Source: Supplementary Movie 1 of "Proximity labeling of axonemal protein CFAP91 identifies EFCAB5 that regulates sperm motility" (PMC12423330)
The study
The authors study proteins of the radial spokes, structures attached to the microtubule doublets of the sperm tail's axoneme, in mice. They make knockout (KO) mice with CRISPR/Cas9, including a line with a large deletion in Efcab5, and examine their sperm and male fertility.

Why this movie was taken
It is part of the sperm motility analysis of the Efcab5 KO line. Spermatozoa from the cauda epididymis were released into TYH capacitation medium and kept at 37 °C for 10 min or 120 min, times representing before and after capacitation. Four labelled panels: WT 10 min (top left), Efcab5 KO 10 min (top right), WT 120 min (bottom left), Efcab5 KO 120 min (bottom right). No fluorescent marker is mentioned; the sperm appear bright on grey. Recorded at 200 frames per second and played at 20, so ten times slower than real time. The 10 and 120 min labels are incubation times, not elapsed movie time. The imaging mode for this movie, total duration and scale are not stated.

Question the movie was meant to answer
How do WT and Efcab5 KO spermatozoa move, and how do their swimming and tail bending compare at the two incubation times?

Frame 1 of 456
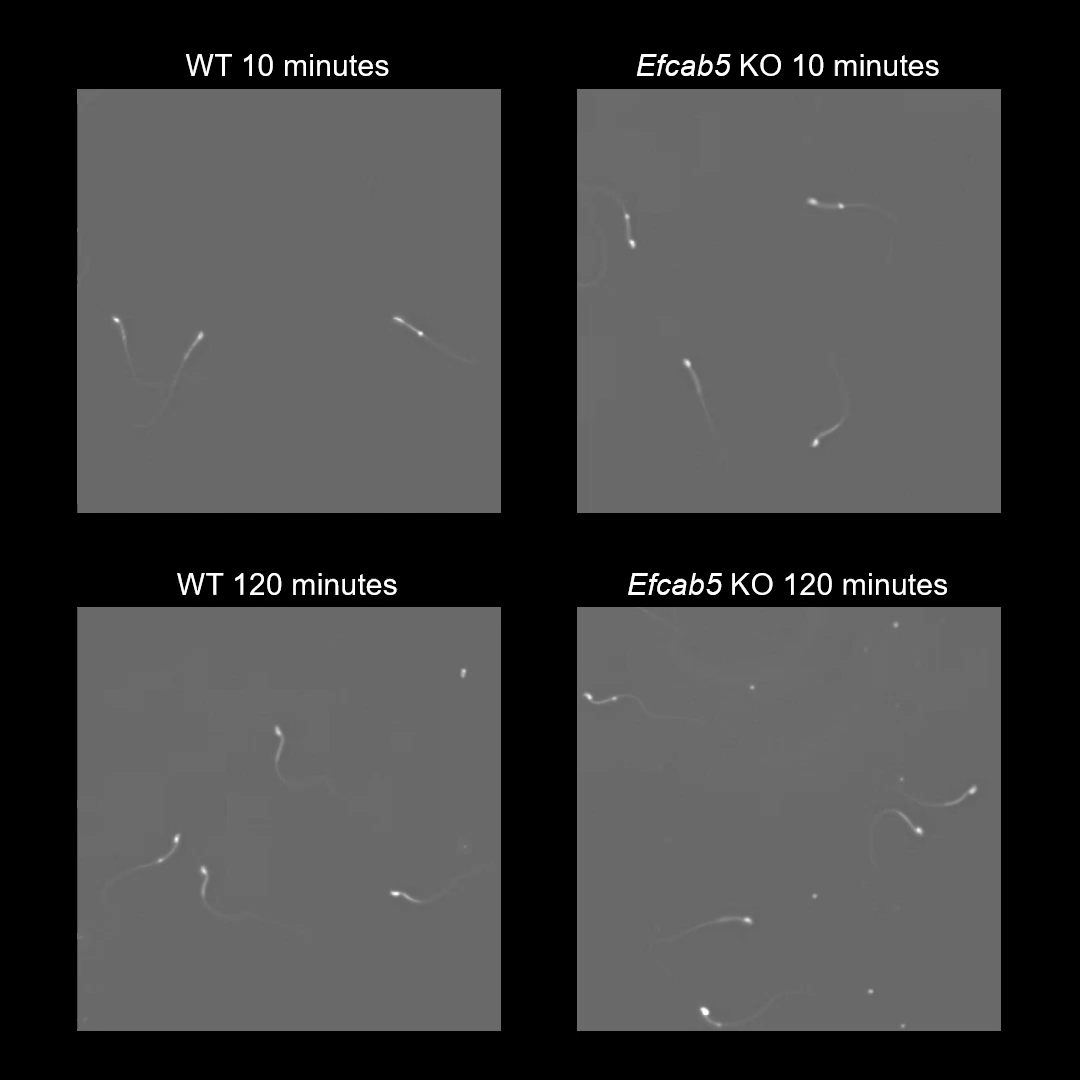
Each cell here is a mouse spermatozoon: a compact head, a mitochondria-wrapped midpiece, and a long tail driven by a 9+2 axoneme. From other work, dynein arms powered by ATP slide neighbouring microtubule doublets, and because the doublets are tethered, sliding becomes bending. Radial spokes reach from each doublet toward the central pair and help coordinate which dyneins are active, so bends form and travel down the tail. During capacitation, bicarbonate-driven cAMP signalling and CatSper calcium entry normally shift the beat toward the deeper, asymmetric bends of hyperactivation. The experiment asks whether sperm lacking Efcab5 can still produce a propagating beat, swim, and change that beat with incubation.

In this first instant, both genotypes have assembled sperm with heads and long tails, so losing Efcab5 has not grossly prevented tail formation. Unlabelled heads and midpieces stand out, probably because they are dense, while the thin distal tail fades. WT tails at 10 minutes are straight to gently curved, and several KO tails are already clearly bent; at 120 minutes, both groups hold pronounced curves, some S-shaped. The bright spot behind some heads may be a retained cytoplasmic droplet. A single snapshot catches arbitrary beat phases, so it cannot yet show beating, speed or hyperactivation.

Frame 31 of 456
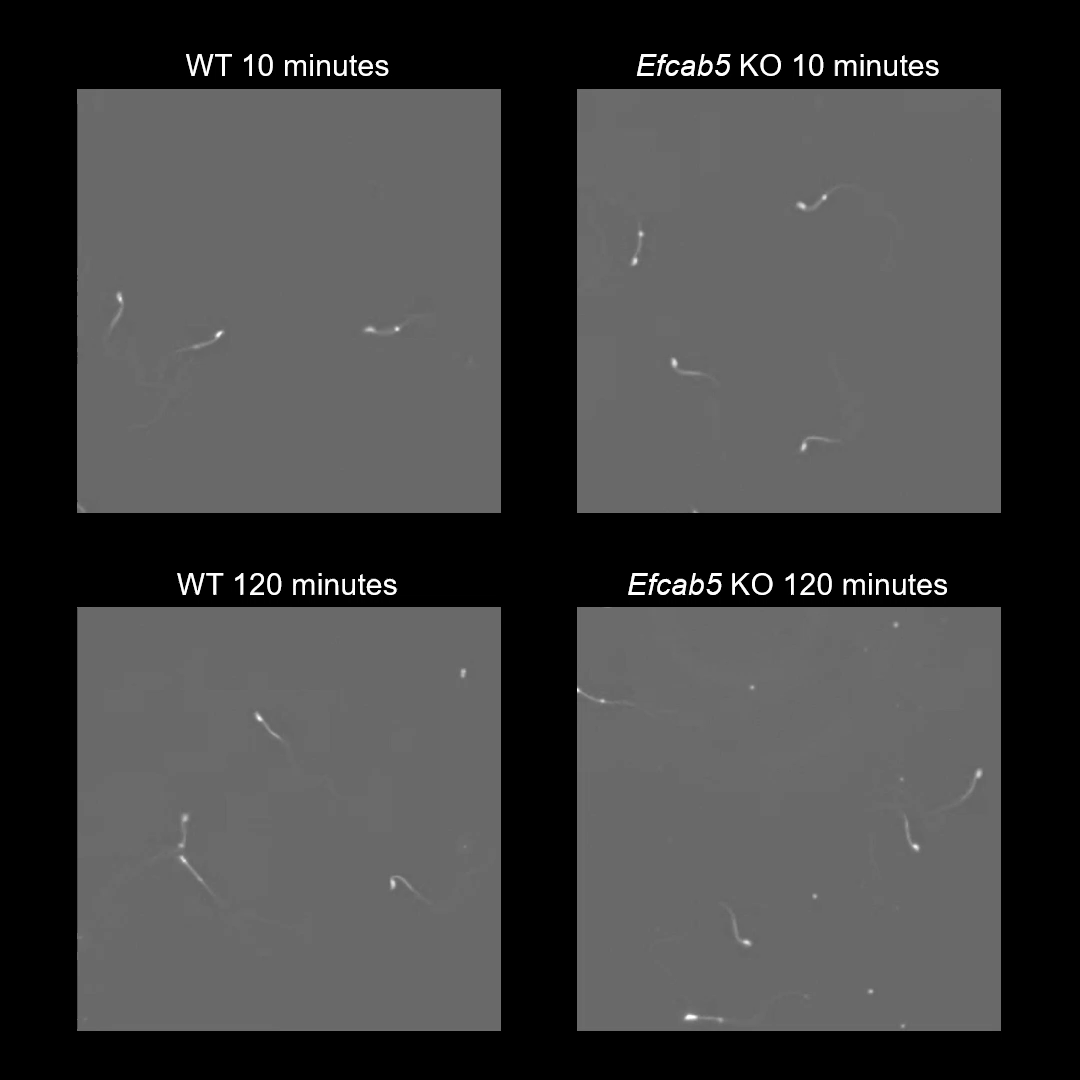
Sperm of both genotypes are beating, so axonemes lacking Efcab5 can still power dynein-driven bending. About every third stored image repeats the one before, so only about 0.1 s of real time passes here, yet midpieces in all four groups change curvature. A WT cell at 10 minutes bends, straightens and rebends about every 40 ms, near 25 Hz. Such cycling probably reflects switching in which doublets' dyneins dominate, the switching that radial spokes help coordinate.

KO midpieces at 10 minutes straighten and rebend every 33–50 ms (20–30 Hz), weakening any idea that the curves seen earlier were fixed. Each deep KO bend, however, returns to the same side, with only a slight swing past straight.

Most heads advance slightly; at 10 minutes WT heads are displaced somewhat farther than KO heads, but side-to-side yaw makes this too brief to rank speed. One WT cell at 120 minutes keeps a deep, same-sided bend, compatible with hyperactivation but not proof. Faint distal tails leave stationary ghosts, probably from compression, so wave propagation to the tip cannot be judged.

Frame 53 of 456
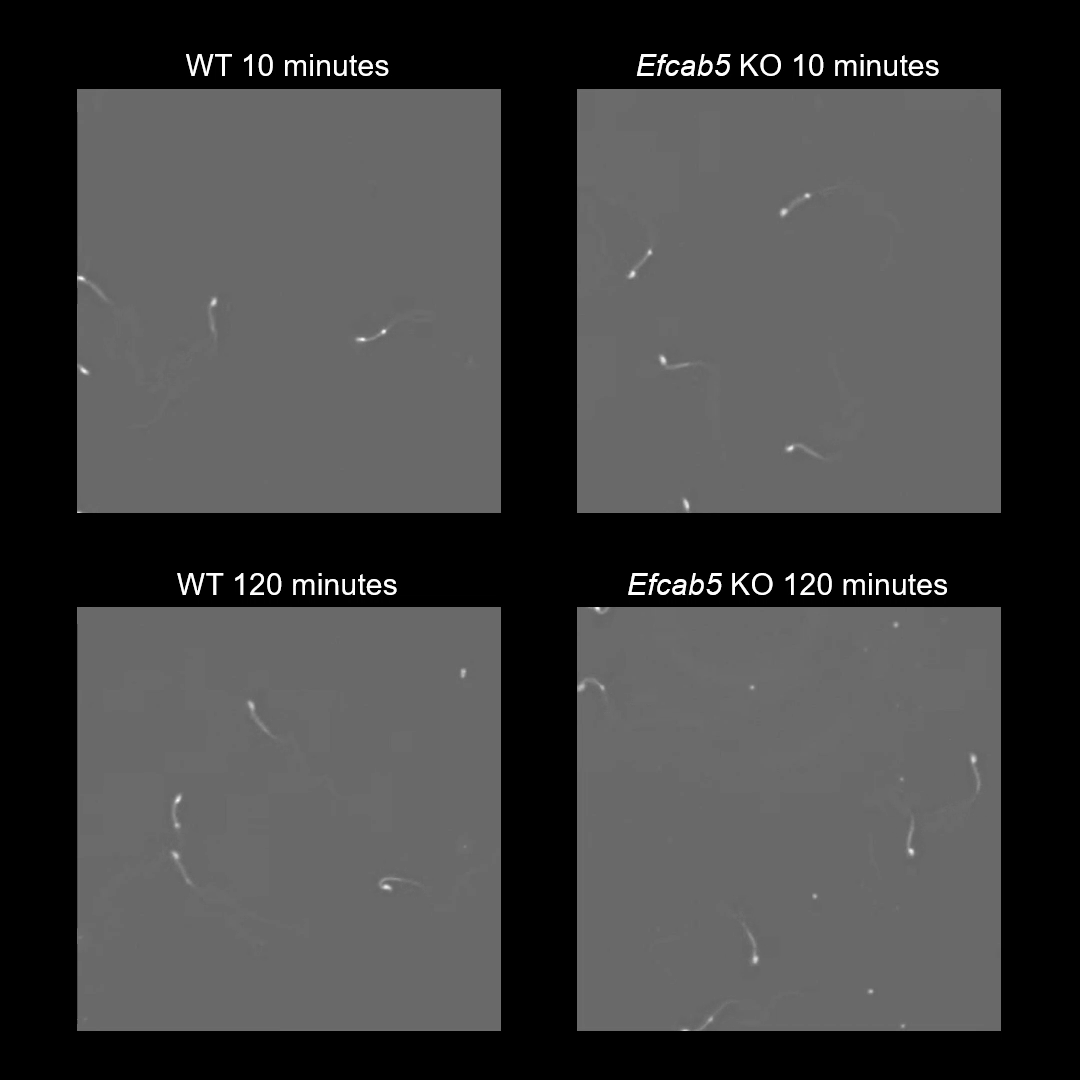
Sperm of both genotypes complete whole bend cycles, so without Efcab5 the axoneme still bends and straightens repeatedly, at least in the midpiece. Over about 0.07 s, one WT cell at 10 minutes returns to the same cupped shape every 40 ms (25 Hz), and KO cells cup again in 33–50 ms, so KO beating is not slower.

The symmetry of the beat differs instead. WT midpieces at 10 minutes swing to both sides, whereas each KO midpiece bends deeply to one side only. KO headings turn steadily with it: about 30–45° since the start at 10 minutes, and 55–60° in three KO cells at 120 minutes. In mouse sperm that do not roll about their long axis, an asymmetric beat drives a circular path [PMC4354980], so these cells may be starting circles. Two WT cells at 10 minutes move their heads farthest, but one also turns sharply while leaving the field.

At 120 minutes, one WT cell stays hooked to the same side while another arches deeply and then relaxes. A KO cell at the field edge also arches strongly, so deep bending is not exclusive to WT.

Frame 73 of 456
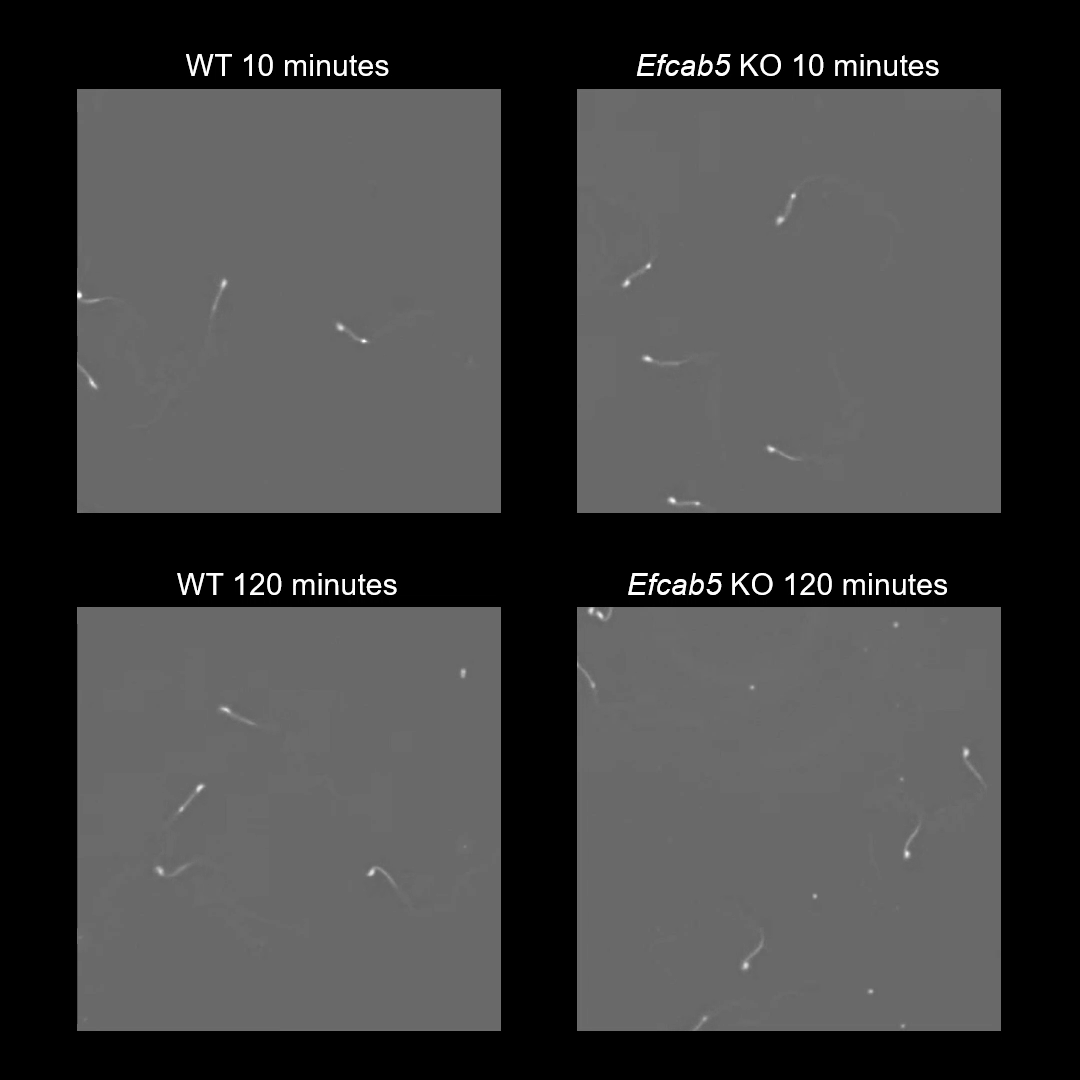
At 120 minutes, a WT sperm releases a prolonged bend: the cell described as staying hooked keeps that side for nearly 0.2 s from the start, then opens, bends briefly the other way and starts to hook again within about 50 ms. The long hold fits hyperactivation, in which, from other work, calcium entry probably prolongs sliding before dynein activity switches. Over this 0.07 s, the uppermost WT cell relaxes its arch, passes slightly to the other side and hooks again about 65 ms after its previous peak (about 16 Hz), so WT cells differ.

KO sperm at 120 minutes repeat smaller, regular bends every 45–60 ms (17–22 Hz). Two swing only slightly past straight and a third hardly leaves its side.

The heads add a clue. WT heads alternate between broad, dim views and narrow, bright ones, as a flat mouse head would when it turns on edge, so WT cells probably roll as they beat. KO heads keep nearly the same look. At 10 minutes, both genotypes keep beating, and WT heads move farther than most KO heads.

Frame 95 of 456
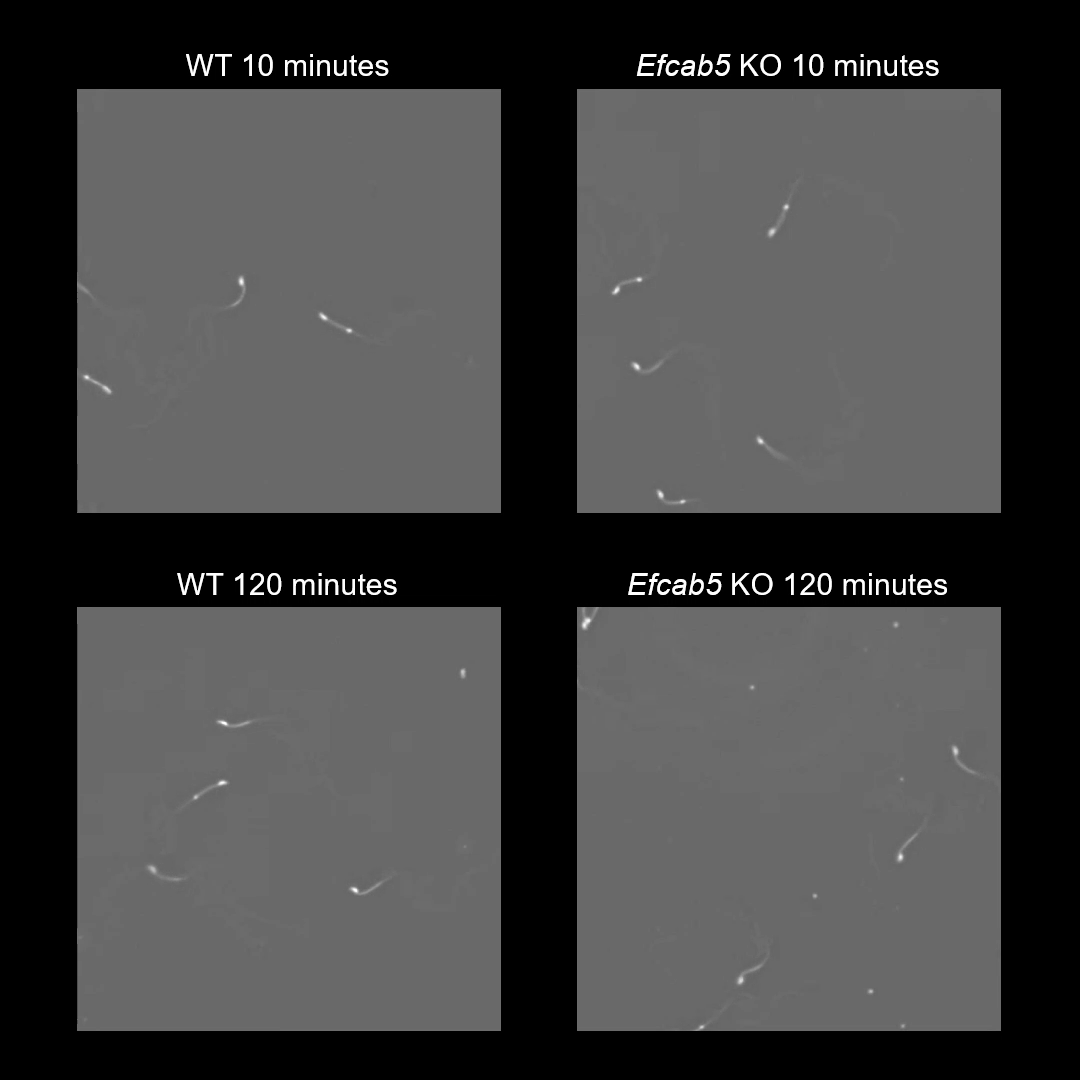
After 120 minutes, Efcab5 KO sperm beat somewhat more slowly than KO sperm at 10 minutes but keep a regular, modest bend, so incubation changes their rhythm without an obvious shift to the slow, deep WT pattern. Over about 0.07 s, the lowest clear KO cell repeats its bend in about 65 ms (15 Hz) and the edge-most one in 55–60 ms (17–18 Hz); a third keeps its bend almost wholly on one side. Among WT cells, one holds a deep bend on one side throughout, the asymmetry expected of hyperactivation, while another passes from a deep arch to an opposite hook.

At 10 minutes, KO cells repeat in 33–50 ms (20–30 Hz) and the two clearest WT cells in about 40–65 ms, so KO beating is not slow.

KO paths keep bending. Since the start, KO cells at 10 minutes have swept about 60–90° of arc, and the edge-most KO cell at 120 minutes about 115°, whereas the two clear WT cells at 10 minutes hold their overall course despite yaw. The KO beat therefore pushes, but it also steers.

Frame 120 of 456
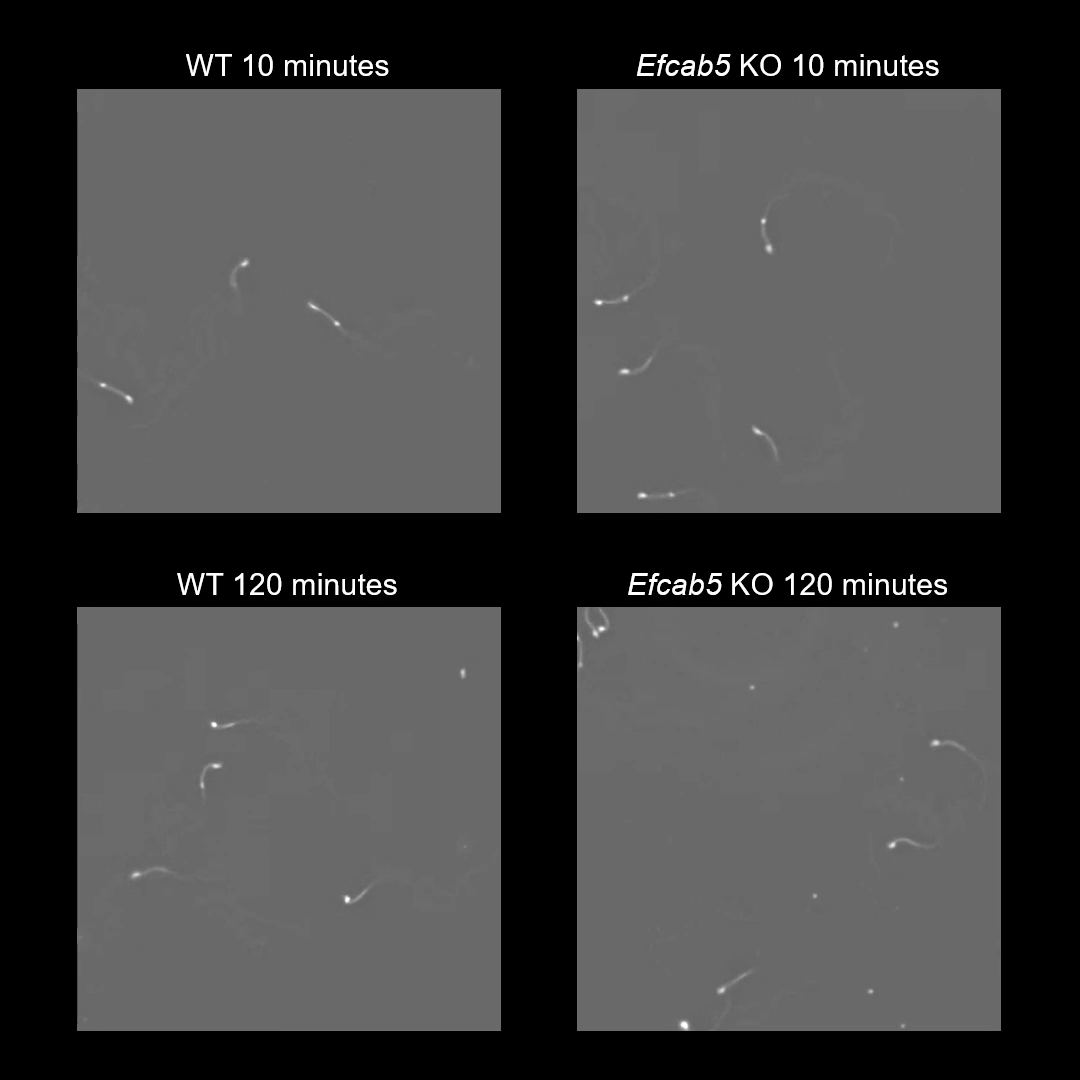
Efcab5 KO sperm incubated for 120 minutes turn their thrust into curved paths: over about 0.08 s each of the three clear swimmers continues along a small circle, now roughly 115–150° round since the start. Their heads move nearly as far as some WT heads in this interval, but along an arc. Two circle clockwise and one counterclockwise, so the turn is not a drift of the fluid. Two KO cells with touching heads also swim in from the edge.

The side of the deep midpiece bend predicts the direction: cells bending to opposite sides circle in opposite senses. In other mouse sperm, whichever face of the head is up sets the direction of circling [PMC4354980], so these cells probably beat alike but lie on opposite faces.

WT cells at 120 minutes differ among themselves: one ends tightly hooked, another reverses twice, and the uppermost keeps its arch. That spread is expected if capacitation is asynchronous.

At 10 minutes, two KO cells rebend about every 40 ms (25 Hz). One WT cell keeps its midpiece almost straight yet advances, so its thrust probably comes from the distal tail, which is too faint to follow here.

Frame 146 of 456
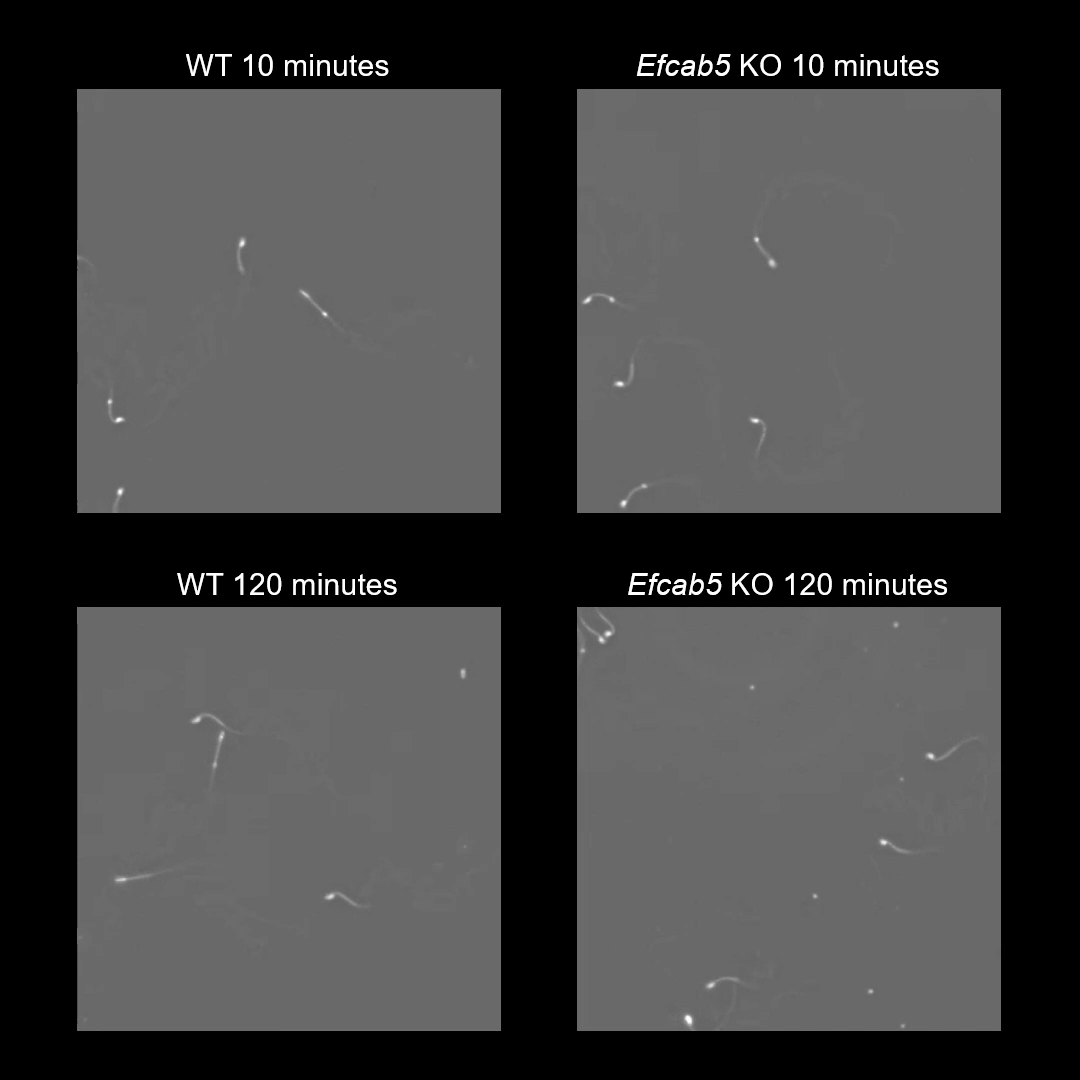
At 10 minutes, both genotypes cycle at similar rates, so Efcab5 loss does not clearly slow dynein switching. Over about 0.09 s, one WT cell repeats its bend about every 43 ms (23 Hz), the lower-left WT cell is less regular, at 40–70 ms, and KO cells repeat every 33–50 ms. What differs is the balance of the bends: one KO cell never crosses straight here and the others do so only slightly, while WT cells bend to both sides as their heads change between broad and narrow views.

At 120 minutes, WT bending is slower and deeper. The uppermost cell passes from a shallow arch through straight to a strong opposite arch within the interval, and its neighbour curls from slightly one way to a deep bend the other way. The edge-most KO cell instead repeats the same bend about every 55–60 ms (17–18 Hz), so it does not share this slow cycle.

That KO cell is now half-way round its circle. All four WT heads shift farther than two of the three clear KO heads; the lower KO cell matches some WT cells.

